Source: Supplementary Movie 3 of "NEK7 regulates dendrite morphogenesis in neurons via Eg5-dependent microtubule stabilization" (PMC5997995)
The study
The authors use cultured mouse hippocampal neurons to ask whether proteins known from cell division, including the kinesin motor Eg5, also act on microtubules in dendrites.

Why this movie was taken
To follow the behaviour of Eg5 in dendrites. Neurons were transfected at 3 days in vitro and filmed at 9 days by spinning-disc microscopy (100x objective). EOS is a fluorescent protein that a 405 nm laser converts to a second colour; here a 1 s pulse was aimed at part of a dendrite. Only the converted signal is shown, in greyscale. Four panels, left to right, as labelled: EOS alone; EOS-Eg5; EOS-atub (alpha-tubulin, the microtubule subunit); EOS-Eg5 + STLC (an Eg5 inhibitor, added 24 h before imaging). The soma lies towards the left. The printed clock, apparently min:s, runs from -00:05 to 03:50, with time zero at photoconversion; the methods state 10 s intervals for about 4 min. No scale bar.

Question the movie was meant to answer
What happens over time to the converted signal of each protein in and around the targeted stretch of dendrite, and does the inhibitor make a difference?

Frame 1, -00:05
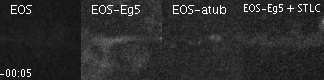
Each panel follows one stretch of dendrite from a hippocampal neuron, a process packed with microtubules that, in mammalian dendrites, point both toward and away from the soma. Eg5 is a four-headed kinesin-5 known from spindles, where it crosslinks neighbouring microtubules and walks slowly toward their plus ends, sliding antiparallel ones apart. Mixed polarity gives it suitable substrate in dendrites too, although whether it binds or moves there is what the experiment asks. Converting EOS locally marks one cohort of molecules, whose fate reports mobility: free EOS should diffuse away within seconds, tubulin built into stable polymer should stay while unpolymerised dimers leave, and Eg5 could be held, drift or be carried directionally. STLC binds the Eg5 motor domain and, in biochemical work, favours a state weakly attached to microtubules, so it tests whether retention or movement depends on motor activity.

The cohort has not yet been marked, five seconds before the pulse. The EOS dendrite is essentially dark, the Eg5 dendrite already shows as a faint streak amid haze, the tubulin dendrite has only a few weak puncta, and the STLC-treated one is a dim band. This is probably autofluorescence or slight prior conversion, a baseline that should not be read as Eg5 enrichment.

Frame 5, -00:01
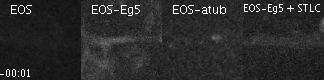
The dendrites have not visibly changed in these last four seconds before the pulse, and no marked cohort exists yet. The faint streak in the Eg5 dendrite keeps its place and strength, the STLC-treated dendrite remains a dim, even band, and the EOS dendrite stays essentially dark. None of them brightens, so the imaging light is not detectably converting EOS at this rate, and a sudden rise after time zero can be credited to the 405 nm pulse.

The steady streak does not show that Eg5 is immobile: even if it is Eg5, molecules could be exchanging while the total stays constant, which is why a local mark is needed. In the tubulin dendrite only one spot persists, probably an autofluorescent organelle or a small aggregate. The other weak puncta noted earlier come and go at noise level and should not be read as tubulin structures.

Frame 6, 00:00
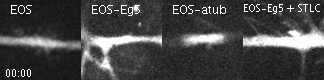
The 405 nm pulse has now marked a cohort in each dendrite, and how far each cohort already reaches gives a first hint of its mobility. Converted tubulin stays in a compact block, with only a faint haze beside it, as expected if most marked subunits are held in microtubules and a minority are free dimers. Free EOS already runs along the whole visible shaft, brightest near the middle, consistent with diffusion during the pulse.

Converted Eg5, with or without STLC, also fills the shaft from edge to edge. It enters side branches in the untreated dendrite and thin, filopodium-like protrusions in the treated one, so probably a sizeable fraction is unbound. Wider illumination could contribute, and saturation hides any peak of retained Eg5, so neither binding nor an STLC effect can be judged yet. The untreated dendrite's earlier haze partly overlaps these branches, so some of it was probably neuronal signal.

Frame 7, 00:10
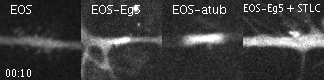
Within ten seconds, the untreated Eg5 cohort has separated into two pools. A mobile pool has left the side branches and most of the shaft, which dim sharply, exposing a compact bright segment just distal to the branch point. Bleaching would not spare one segment, so these molecules are probably held there, most simply by binding microtubules. Its distal edge is sharp and its soma-facing edge tapers, but saturation hid its starting shape, so this is not yet evidence of directed movement.

With STLC, Eg5 dims only modestly and evenly along the shaft, with no comparable segment emerging. That fits weakened microtubule attachment, although this dendrite is still near saturation and a retained peak could be masked. Free EOS loses almost half its signal along the whole shaft, as expected of a diffusing protein, although its middle stretch stays brighter than the flanks rather than evening out. Tubulin keeps its block with its length unchanged while the flanking haze fades, supporting the earlier reading of stable polymer plus a few departing dimers.

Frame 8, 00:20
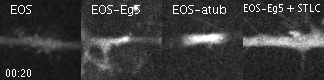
The STLC-treated dendrite has now dimmed enough to show internal texture, and no compact Eg5 segment emerges from the earlier near-saturation. The cohort stays spread along the whole shaft, fading in the shaft, the thin protrusion and the small bright outgrowth alike. This weakens the idea that a strong retained peak was being masked, and fits Eg5 that exchanges freely when its motor is inhibited. Brightness also follows dendrite thickness, so weak binding could still be hidden.

In the untreated dendrite the mobile Eg5 pool keeps draining, with shaft and side branches dimmer, while the held segment persists. Its sharp distal edge has barely moved and its soma-facing part has faded, leaving the brightest material at the distal end. That is probably unbinding or dispersal and does not yet show transport. Tubulin's block is essentially unchanged, which argues against bleaching as the main cause of these losses if imaging was matched. Free EOS loses about another third in these ten seconds, more in the flanks than in its middle stretch, so exchange of the unbound control is still under way.

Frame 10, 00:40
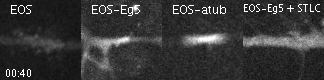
The untreated Eg5 dendrite has passed from rapid clearance to slow loss. Its held segment dims only slightly, with the distal edge in place, while side branches and flanking shaft barely change. Most freely diffusing Eg5 has probably already spread out, leaving a pool that unbinds slowly or rebinds nearby. Nothing has yet moved detectably along the shaft; a slow motor might need minutes to show it.

With STLC, Eg5 loses about a third of its signal along the whole shaft without exposing a held segment. The small outgrowth, as bright as the shaft at 20 s, is now dimmer than it. If this is a spine-like protrusion, Eg5 is probably draining late through a narrow neck, though a change of shape or focus could contribute.

Tubulin's block keeps its length but now dims modestly, mostly toward its soma-facing end, so some turnover or bleaching may be contributing. Free EOS also loses nearly a third, but unevenly: a middle stretch with spine-like protrusions is now about twice as bright as the shaft on either side. A minority of EOS therefore leaves slowly, perhaps delayed in protrusions, so slow loss from a marked stretch does not by itself prove microtubule binding.

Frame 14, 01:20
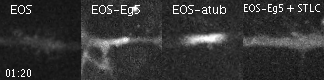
The two Eg5 dendrites keep diverging. With STLC, converted Eg5 falls by another third or so, evenly along the shaft; the thin protrusion has nearly faded out and no held stretch is left behind. Since 20 s it has declined at least as fast as free EOS, so weak residual binding is not needed to explain its gradual loss; a long marked stretch exchanging with unmarked neighbours is enough. The steady tubulin block argues against bleaching as the main cause, if imaging was matched.

Without the inhibitor, the compact segment still stands out with its distal edge in place at 01:10, losing little since 00:40. The picture of this dendrite at 01:20 repeats the one from 00:50, so it adds no later evidence; retention is clear to 70 s, directed movement is not.

The small outgrowth in the treated dendrite briefly approaches the shaft's brightness at 01:10 and is dim again at 01:20. A single bright picture is probably a change of shape or focus, so late emptying of Eg5 through a narrow neck remains possible. Free EOS loses about a quarter, and its middle stretch stays roughly twice as bright as the flanks.

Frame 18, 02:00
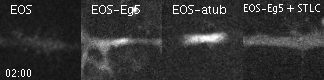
Eg5 without the inhibitor remains in its slow phase, but the held segment now fades unevenly. Its distal part has lost nearly a fifth of its signal since 00:40 while its soma-facing part has hardly changed, so the distal end is no longer clearly the brightest. The segment neither broadens nor shifts relative to the dendrite, and its distal edge is still in place at two minutes. In vitro, full-length Eg5 moves at only about 7 to 40 nm per second [PMC7015671], and on mixed-polarity microtubules bound motors would walk both ways, so slow movement could be hidden here. Local unbinding from the distal part is a simple explanation; a slight tilt of the dendrite is another. The side branches decline slowly, probably as Eg5 keeps diffusing out of them.

Tubulin's block holds its position, length and most of its brightness. In that dendrite, then, the marked microtubules neither turn over much nor slide detectably as a bundle.

With STLC, Eg5 dims by nearly a fifth, evenly and still without a held stretch, and free EOS is a little fainter. The slowing of both losses suggests that most local exchange is already over.

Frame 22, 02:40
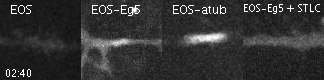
The held Eg5 pool keeps its place, and its internal balance keeps shifting. The distal part of the untreated segment is slightly dimmer by 02:40, leaving the soma-facing part as bright or brighter, while the distal edge has moved no more than the dendrite itself. Motors letting go mainly from the distal part would do this, with some perhaps rebinding closer to the soma. Slow movement toward the soma could look similar, but no front advances into the neighbouring shaft, whose Eg5 level stays flat. The side branches go on emptying slowly.

Tubulin's block keeps its distal end and nearly all of its two-minute brightness, while its soma-facing side is slightly dimmer. Since 20 s, the held Eg5 has declined little more than the tubulin in its own dendrite. Its fading is therefore slow enough that bleaching could explain part of it, and the held pool is strikingly stable for a motor.

With STLC, Eg5 falls by about another fifth, evenly along the shaft, to roughly a quarter of its 10 s level. Free EOS is at a similar fraction, still visible as a faint middle stretch. The inhibited motor thus clears about as completely as free protein, with no late retained segment emerging.

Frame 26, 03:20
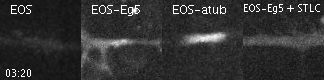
Little changed over these 40 s: the dendrites are in a slow tail, and the difference between them persists. Untreated Eg5 still stands out as a compact segment, a little dimmer, mainly through further loss from its distal part, and no front moves either way. A held pool lasting over three minutes need not involve constant rebinding: full-length Eg5 in vitro can run for more than 10 micrometres at tens of nanometres per second, which implies attachment for minutes under some conditions [PMC7015671], whereas truncated dimers take only about eight steps at a time [PMC1716758]. Tetramers gripping two microtubules, or local rebinding, could each lengthen the stay here. The side branches keep losing Eg5 slowly while the soma-facing shaft changes little.

With STLC, Eg5 remains an even, dim band with no retained peak, as if mixing along the shaft is nearly complete. Its thicker dendrite and longer marked stretch still make this one-cell comparison imperfect. Tubulin's block keeps its distal end, with slight further dimming, so most of its lattice remains in place. Free EOS is dim but still outlines its middle stretch.

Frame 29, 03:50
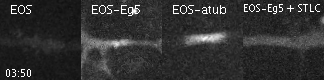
The dendrites end the movie in the same slow tail, with no new redistribution in the last 30 s. The untreated Eg5 segment still stands above the shaft almost four minutes after marking, although its last picture repeats the one at 03:40. Its distal part is now clearly dimmer than its soma-facing part, which gives no support to motors piling up at the distal end. Local release is the simplest reading; slow walking, in one or both directions, is still possible.

Tubulin keeps its block and its distal end but has dimmed further, most on its soma-facing side, which has lost about 40% since 20 s. Some turnover there, bleaching or a change of focus could contribute. The block overall and the held Eg5 segment each keep about 70% of their 20 s signal, so the held motor is retained about as well as marked tubulin. STLC-treated Eg5 keeps only about a quarter, as does free EOS, which still faintly outlines its middle stretch.

Eg5 therefore behaves as a freely moving pool plus a pool held almost like polymer, and the second probably needs a motor that can bind firmly. However, 24 h of STLC could also have altered the microtubules themselves, and no tubulin dendrite with STLC is shown to exclude that.

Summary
Dendritic Eg5 behaves as two pools, one mobile and one held locally, probably on microtubules. Before the pulse (-00:05, -00:01) no dendrite carried a marked cohort. At 00:00 free EOS and both Eg5 cohorts already filled the visible shaft, whereas tubulin formed a compact block. By 00:10 mobile Eg5 had drained from the untreated shaft and side branches, exposing a bright segment just distal to the branch point. From 00:20 to 03:50 that segment kept about 70% of its signal, about as much as tubulin kept in its own dendrite. Its edges moved no more than the dendrite, but its distal part faded while its soma-facing part held. Tubulin kept its block and its distal end, losing most on the soma-facing side. With STLC, Eg5 dimmed evenly along the shaft to about a quarter of its 20 s level, much like free EOS, and no held segment emerged, as expected if inhibition weakens attachment.

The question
Partly answered. Free EOS mostly disperses (00:00 to 00:40), though a faint remainder still outlines the middle stretch at 03:50. Tubulin stays where it was marked (00:10 to 03:50). In a separate EOS-tubulin dendrite from this study, a bleached gap likewise kept both edges, which supports a stable lattice. Eg5 shows quick loss of one pool and near tubulin-like retention of another (00:10, 00:40, 03:50). No directed Eg5 front is visible, but slow walking is not excluded. The inhibitor dendrite clearly differs, lacking a retained segment from 00:20 onward. Whether STLC caused that is less certain: there is one dendrite per condition, the treated one is thicker and marked along a longer stretch, early frames are saturated, and 24 h of drug could have changed the microtubules. Several pictures of the untreated Eg5 dendrite are repeated (including 01:20 and 03:50), so its time course has fewer independent points than the clock suggests.

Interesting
The held Eg5 segment has two bright parts, and only the distal one fades, to little more than half of its 20 s signal by 03:50. Motors may let go faster there, or shift slowly toward the soma; a tilt in focus could contribute. Low to moderate confidence. Faster imaging of single Eg5 molecules with a microtubule marker would separate these.

Free EOS leaves slowly from a middle stretch with spine-like protrusions, which becomes about twice as bright as its flanks by 00:40 and stays so. Thickness alone would not make this contrast grow. Narrow necks or a slowly exchanging fraction may delay it; moderate confidence in the pattern, low in the cause. A membrane marker and conversion of single protrusions would test this.

The STLC-treated dendrite is thick and bears several thin protrusions and a bright outgrowth that faded more than the shaft and was nearly gone by 03:50. It may have emptied, retracted or left focus. Losing Eg5 activity might alter dendrite calibre or protrusions, but one cell cannot distinguish this from normal variation; low confidence. Blinded measurements across many treated, vehicle and Eg5-knockdown neurons, with STLC-resistant Eg5 as rescue, would show whether it is real.

